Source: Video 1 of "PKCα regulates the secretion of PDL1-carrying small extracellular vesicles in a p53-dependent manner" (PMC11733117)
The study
The authors use cultured human non-small cell lung cancer cells to study how small extracellular vesicles carrying PD-L1, an immune checkpoint protein, are released, and what calcium and PKC signalling do in it.

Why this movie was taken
It is part of the basic description of the reporter. H1299 cells (p53-null) stably express PD-L1-pHluorin, PD-L1 joined to a pH-sensitive fluorescent protein that is dim in acidic compartments, such as the lumen of multivesicular bodies, and bright at neutral pH. No drug or stimulus is mentioned for this movie. One panel, one channel, shown in greyscale (brighter means more reporter signal). Live widefield-type fluorescence imaging (DeltaVision system, 60x or 100x objective, room temperature). The printed clock runs from 00:00 to 03:00, read as minutes:seconds; 91 frames, so about 2 s apart. Playback is 12x normal speed. No scale bar is visible in the frames supplied.

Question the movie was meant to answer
Does the PD-L1-pHluorin signal change over time in a living cell, and if so where, how often and for how long?

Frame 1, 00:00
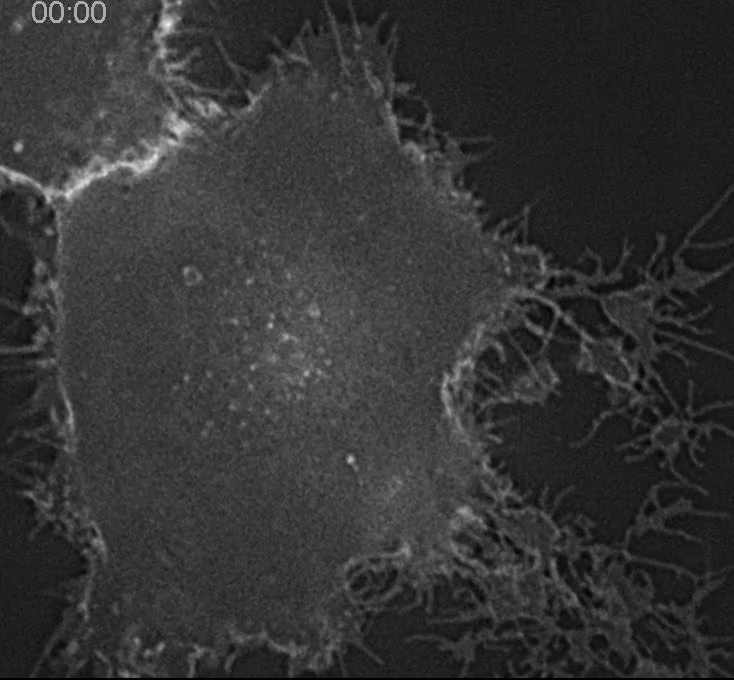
This H1299 lung cancer cell carries PD-L1, a membrane protein that inhibits T cells through PD-1, both on its surface and in endosomes. Some endosomes mature into multivesicular bodies (MVBs), whose membrane buds inward to form small vesicles. An MVB can go to the lysosome or fuse with the plasma membrane and release those vesicles as exosomes. For the reporter to work, its pHluorin must face the lumen or the outside: acid quenches it inside an MVB, and fusion would expose it to neutral medium, giving a sudden local flash. The movie asks whether such flashes occur without a stimulus, and where, how often and for how long.

At the start, much of the PD-L1 is already at the surface, outlining the cell body, its filopodia and the branched processes, probably retraction fibres, beyond its edge. The contact with the neighbouring cell is brightest, probably because two folded membranes are stacked there, though PD-L1 enrichment is possible. Faint puncta cluster centrally, and one compartment shows a labelled rim around a dimmer lumen; these are probably weakly acidic endosomes or secretory carriers. An isolated bright spot lies away from the cluster, but a single frame cannot separate fresh fusion from a stable neutral vesicle. This steady surface pool is the background any flash must exceed.

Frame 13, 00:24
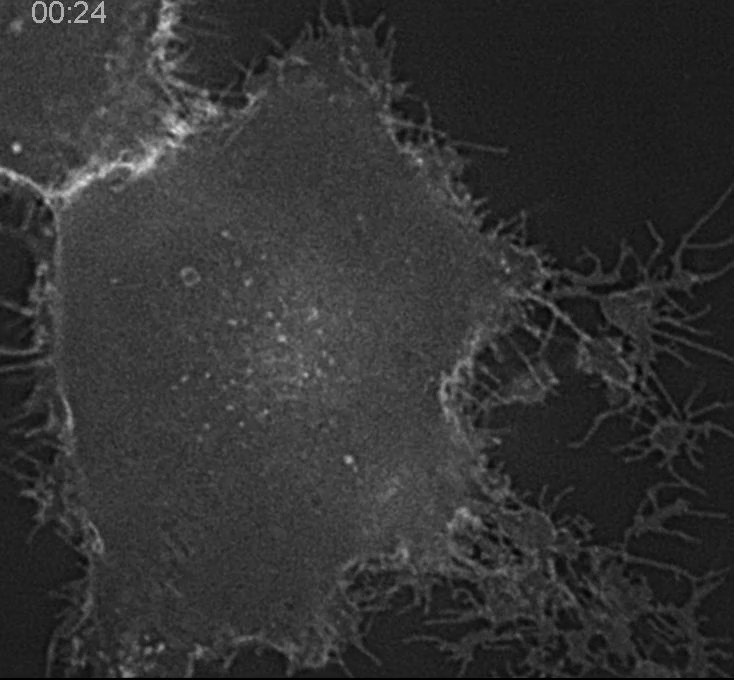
The cell shows no clear fusion flash in its first 24 s, but one change is worth weighing. At 00:20 several puncta in and around the central cluster appear or sharpen in the same step as the rimmed compartment, which a small focus shift explains better than many endosomes changing pH at once. The short, rod-like punctum that comes up at the cluster's edge can be explained the same way. One punctum on the cluster's outer side, however, falls to about a third within 4 s while its neighbours stay sharp. That decay would suit a brief fusion, though its onset cannot be separated from the shift.

The isolated spot raised earlier keeps its place and nearly its brightness throughout. Steadiness does not rule out release: in HeLa cells, fusion signals from the exosome marker CD63-pHluorin lasted about 107 s on average [PMC5839777]. The spot could be a docked vesicle with a near-neutral lumen, or exosomes stuck to the membrane after a fusion before the movie began. The neighbouring cell holds a similar lasting spot.

The surface is livelier: filopodia along the free edges change shape within seconds, one reaching well outward by 00:24, probably driven by actin turnover. The branched processes beyond the edge largely keep their layout, as expected of adherent retraction fibres.

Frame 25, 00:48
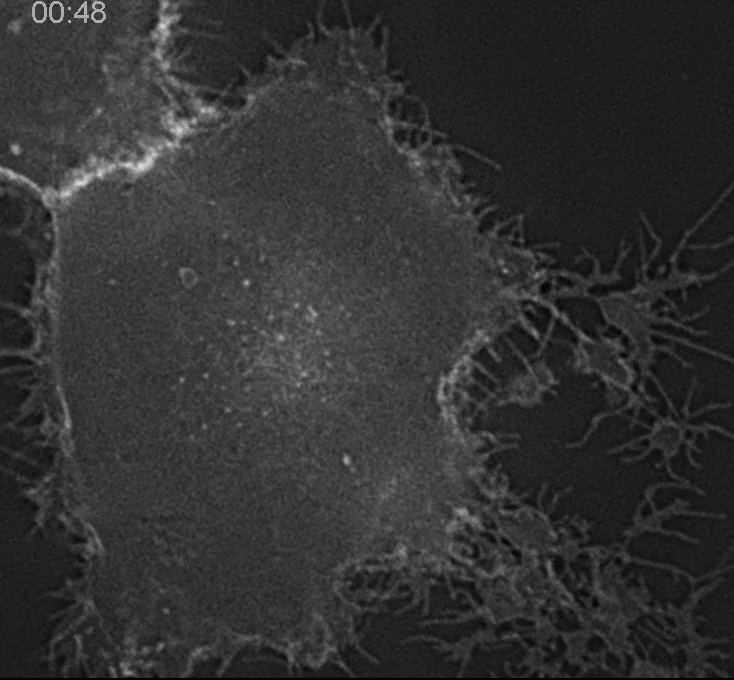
The cell now gives its first good candidate for a spontaneous fusion. At 00:26 a compact PD-L1 spot lights up in the periphery, between the central cluster and the lower free margin, within one 2 s step and with no vesicle seen arriving. It stays at that site, loses about two thirds of its signal by 00:32 and leaves a faint remnant until about the mid-40s. Nothing else brightens or sharpens with it, so focus is a poor explanation. Sudden gain at a fixed place followed by decay is what pHluorin should do when an acidic vesicle opens to the medium, but this one channel cannot say whether an MVB or a recycling vesicle fused. A second spot, at the outer edge of the cluster, appears at 00:40 and fades over roughly 10 s; its onset coincides with a focus shift, so it is weaker evidence.

Beside the cell contact, a small dark spot present since 00:00 carries a bright fold or crescent that sharpens and fades repeatedly, clearly around 00:30. The dark spot is probably an unlabelled body or pit, and its changing outline follows focus, so it is not evidence of endocytosis or acidification.

The rimmed compartment looks more angular at times without bursting or filling, which focus alone could produce. A long filopodium along the free edge swings and bends, so the surface remains active.

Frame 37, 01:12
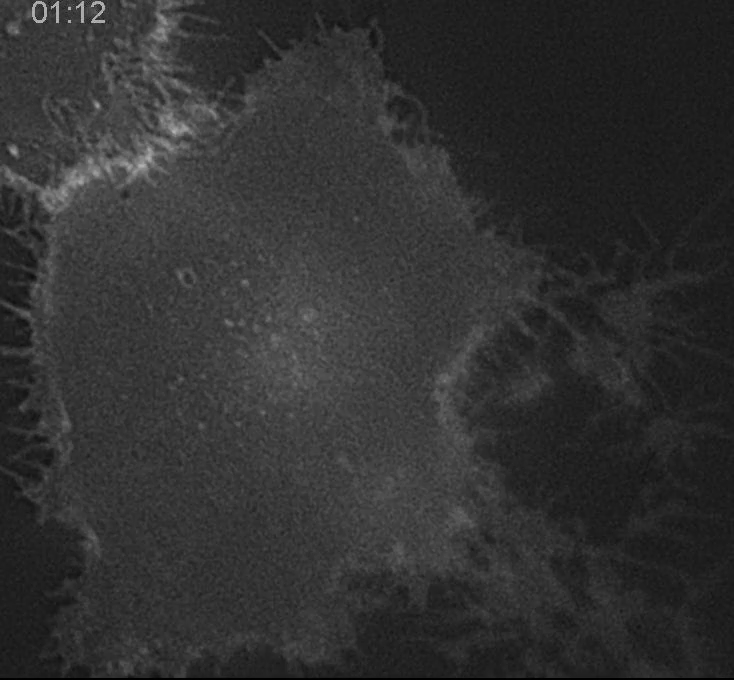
The cell sends a PD-L1 carrier out of its central cluster and brings it back. A bright punctum emerges at 00:52, moves away from the cluster until 01:00, reverses, and is back at the cluster by about 01:06. An outward run and a return along nearby paths within 14 s suit a recycling carrier or endosome switching between kinesin and dynein on microtubules, though neither is labelled. Near the lower margin another punctum, first seen at 00:48, shifts for a few seconds and then stays put until about 01:08. Both remain visible while moving, so their lumens are probably not strongly acidic, and their movement separates them from a fusion fixed at one site.

The large late change is a focus shift. By 01:12 the substrate-attached branched processes blur while fine projections over the neighbour's side of the contact sharpen, so we are probably now looking higher in the cells. Those projections are likely microvilli or dorsal filopodia carrying surface PD-L1 that were out of view, rather than newly grown.

This shift helps place the compartments in depth. The isolated spot stays sharp at 01:00 with the processes and fades with them at 01:12, so it probably sits near the lower membrane; its fading is not evidence of acidification. The rimmed compartment blurs at 01:00, returns by 01:04 and remains visible at 01:12, so it probably lies higher.

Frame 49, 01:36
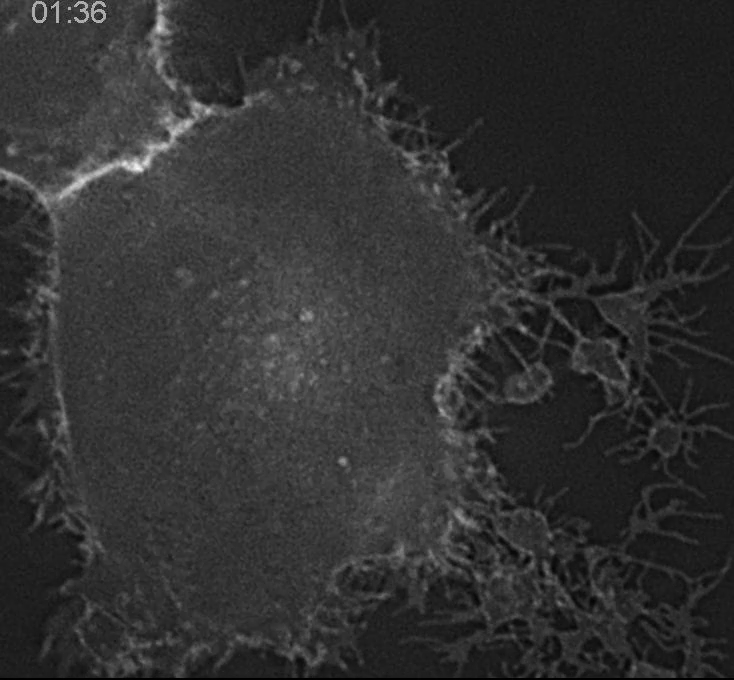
The cell shows several sudden PD-L1 gains, though each has a rival explanation to fusion. At 01:16 a spot lights up inside the central cluster, holds its place and fades away within about 10 s while neighbouring puncta stay sharp. Its decay suits a brief fusion, but it appears as focus is recovering. At 01:24 a spot flashes among the attached processes beyond the cell body and fades over about 6 s; a surface event there or a drifting vesicle touching down would look alike. At 01:30 a punctum appears in one step close to the rimmed compartment and is still there at 01:36. Exposure to neutral medium could do this, as could a carrier arriving from another depth.

Otherwise the change fits the focal plane moving back down: projections over the neighbour's side of the contact fade, the attached processes sharpen and the contact narrows to one bright line, as expected of two apposed PD-L1-bearing membranes. The rimmed compartment blurs with this shift, so its dimming is not acidification. The isolated spot returns by 01:16, so its earlier fading was focus. Lasting over 90 s, it could be a stable vesicle or exosomes stuck after earlier release.

Beyond the cell edge, membrane-outlined swellings sit along the processes. They were already there at 00:00, and may be leftover lamella or migrasome-like bodies; in melanoma, PD-L1 is found with TSPAN4 on migrasomes and retraction fibres [PMC13155135].

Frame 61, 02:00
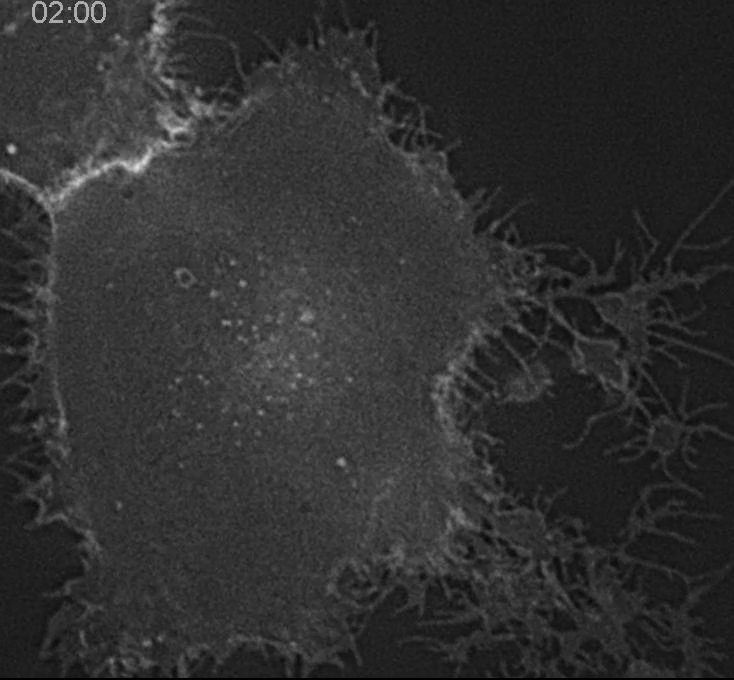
The cell gives its sharpest fusion candidate so far. At 01:56 a PD-L1 spot flashes at one site in the upper part of the central cluster, rising from background within 2 s, the largest one-step gain yet. It falls to about 40% at 01:58 and under 20% at 02:00. The signal just around the site fades more slowly than its centre, hinting at reporter spreading into the surrounding membrane. Surrounding puncta do not change, so a focus shift is unlikely, although one vesicle crossing the plane is possible. Such a short signal suits delivery of PD-L1 to the surface by a recycling vesicle as well as exosome release: in HeLa cells the membrane cargo VAMP2 faded in about 2 s, CD63 in about 107 s [PMC5839777].

A mobile carrier also appears, at 01:42, changes direction repeatedly over the next 16 s, and by 02:00 a matching punctum lies near the cell's lower flank, as expected of microtubule transport. About two dozen puncta resolve around the cell centre from 01:48, together with the rimmed compartment, as the plane rises. The punctum that appeared at 01:30 blurs and sharpens with that rim, so it too probably lies above the basal membrane.

The rimmed compartment has stayed intact for two minutes. If pHluorin faces its lumen, a visible rim means that lumen is not strongly acidic, which makes it a poor candidate for a mature MVB ready to release. The isolated spot persists.

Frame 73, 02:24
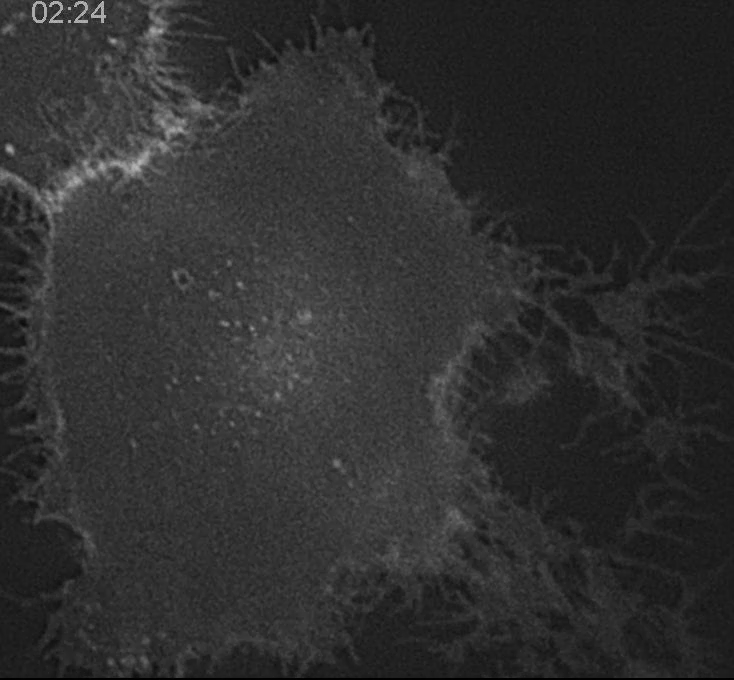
The cell is still moving a PD-L1 carrier through its cytoplasm, probably the one first seen at 01:42. The punctum rests near the lower flank from about 02:02 to 02:10, runs inward between 02:10 and 02:16, then drifts more slowly partway back toward the edge until it dims at 02:24. Followed at every 2 s step, it is most simply one vesicle. This pause, run and reversal suits an endosome or recycling carrier pulled by dynein and kinesin on microtubules, though neither motors nor tracks are labelled. It stays visible as it moves, so its lumen is probably not strongly acidic. Fusion would instead give a gain fixed at one site. One spot at the lower edge of the central cluster does come up at 02:24, but it does so as the plane is rising and has not faded, so a vesicle entering focus explains it equally well.

The isolated spot keeps the short tail of fainter puncta it has carried since 00:00. This may be an endosomal tubule or a row of vesicles or released particles; the lasting arrangement shows a stable structure rather than new tubulation.

The rimmed compartment persists, intact. The attached processes blur by 02:24 while the neighbour's surface projections sharpen, so the overall dimming there is again focus, not loss of PD-L1.

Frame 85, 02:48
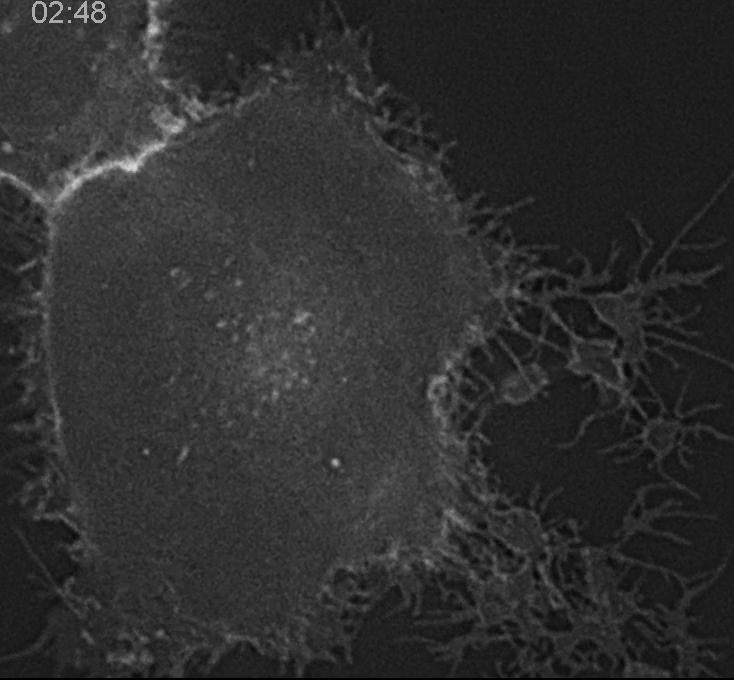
The cell shows a second kind of fusion candidate, sudden but lasting. A rod-like PD-L1 structure below the central cluster is absent at 02:34, fully present at 02:36 and still there at 02:48. It appears in one step, with no carrier seen travelling in and no focus shift to bring it up. It then stays in place and shortens by roughly a third to a half over the first 10 s or so. In a companion movie that the authors offer as typical PD-L1 fusion, a rod also lights up in one step and shortens into a compact spot, so an elongated, lasting signal does not argue against fusion. A tubule or elongated MVB opening to the medium would explain it; a neutral tubular carrier rising into focus remains possible.

The carrier followed earlier is back in view beside it from 02:30 and holds nearly still until 02:48. At 02:28 a similar punctum shows once, a short run away, which may be the same vesicle on an excursion or another.

By 02:48 the attached processes and their swellings are sharp again and the contact is a narrow line, so the focal plane has dropped. The rimmed compartment stays intact to 02:44, then fades with this shift, which is not evidence of rupture or fusion. The isolated spot becomes compact as its fainter tail weakens, so the tail probably lies higher.

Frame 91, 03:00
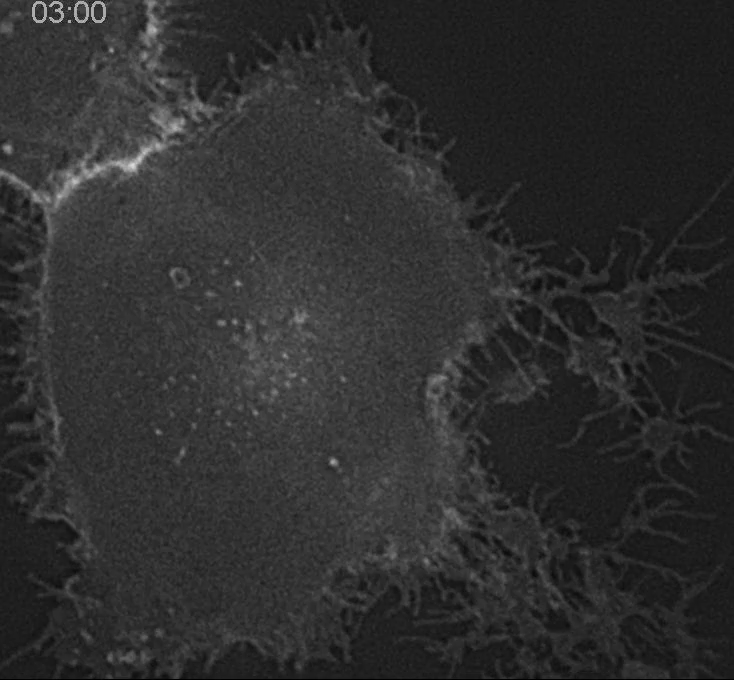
The cell ends its three minutes still trafficking PD-L1, with the rod keeping its place as the fusion candidate. The rod lasts to 03:00, at least 24 s, and has become shorter. At 02:50 the focal plane drops, so the attached swellings sharpen while the rimmed compartment and the mobile carrier nearly vanish, yet the rod remains visible. It therefore probably lies nearer the lower membrane than they do, where opening to the outside is possible, although a basal tubule would look the same. Its persistence does not exclude exosomes, which can stay attached at a fusion site [PMC5839777].

The small carrier that had paused nearby moves inward between 02:48 and 02:54, then slips partly back by 03:00, as expected of intermittent movement on microtubules. By 02:52 the rim is back, intact, so its loss was focus. The isolated spot's faint tail also returns by 03:00 as the plane rises, so it probably lies higher rather than having left.

PD-L1-pHluorin therefore changes here through surface remodelling, vesicle movement and a few sudden gains fixed at one site. Those gains fit spontaneous fusion, but one pH-sensitive label cannot show which compartment fused or whether exosomes left, and events that were out of focus or hidden by the surface pool would be missed.

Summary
H1299 cells display PD-L1 on their surface and also hold it in endosomes. MVBs fusing with the plasma membrane can release it on exosomes; the reporter should flash if pHluorin leaves an acidic lumen.

From 00:00, surface PD-L1 outlines the cell, its filopodia, the contact with its neighbour and branched processes beyond the edge. Filopodia reshape throughout, probably through actin turnover. A few PD-L1 spots light up suddenly at fixed sites, most clearly at 00:26, 01:56 and 02:36, as fusion would predict.

Inside, puncta cluster centrally, while a rimmed compartment and an isolated spot with a faint tail recur to 03:00. A carrier leaves the cluster at 00:52 and returns by about 01:06. Another, seen from 01:42, rests near the lower flank, runs inward at 02:10–02:16, partly reverses, pauses and steps inward again by 02:54. Such movements suit microtubule transport, though motors are unlabelled. Focus repeatedly shifts, notably near 01:12, 01:36 and 02:24, so whole-cell sharpening or dimming does not show altered pH or PD-L1 amount.

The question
Yes, the signal changes, in three ways: filopodial remodelling at the edges within seconds, carrier movement in the cytoplasm, and sudden gains at fixed sites. The three best gains are in the periphery at 00:26 (about two thirds lost in 6 s, with a faint remnant), in the upper central cluster at 01:56 (mostly gone in 4 s) and a rod below the cluster from 02:36 (at least 24 s). If all three are fusions, this cell shows about one per minute in the plane seen. Gains at 00:20, 00:40, 01:16 and 02:24 coincide with focus changes, one at 01:24 lies over the attached processes, and one at 01:30 persists above the basal membrane; these are uncertain. A companion movie of PD-L1 fusion holds many one-step spots lasting from one frame to nearly two minutes, so neither brevity nor persistence alone decides. Exosome release cannot be told from delivery of PD-L1 to the surface by recycling vesicles, and fusion between frames, out of focus or masked by surface PD-L1 could be missed.

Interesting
1. The rod appears in one step and then shortens, much like a rod in the companion movie. It could be a tubule or elongated MVB opening to the medium. Moderate confidence in the sudden onset, low in its identity. Test with a second, pH-insensitive tag, CD63 and Rab11 labelling, and TIRF.

2. The rimmed compartment stays intact for three minutes, disappearing only with focus. If pHluorin faces its lumen, it is probably an enlarged, weakly acidic endosome or macropinosome. Moderate confidence. Test with Rab5, Rab7, CD63 and dextran labelling, and an ammonium chloride pulse to reveal quenched internal vesicles.

3. Membrane-outlined swellings sit on the processes from 00:00. They could be migrasomes, giving PD-L1 a second route out of the cell, or leftover lamella; in melanoma, PD-L1 and TSPAN4 share migrasomes and retraction fibres [PMC13155135]. Low confidence in migrasomes. Test with TSPAN4 labelling, longer movies and electron microscopy.

4. The isolated spot lasts three minutes near the lower membrane, fading only with focus. It could be a docked near-neutral vesicle or exosomes stuck after earlier release. Persistence is fairly certain, identity is not. Test with a brief acid wash: exposed pHluorin should dim at once, enclosed pHluorin should initially be protected.

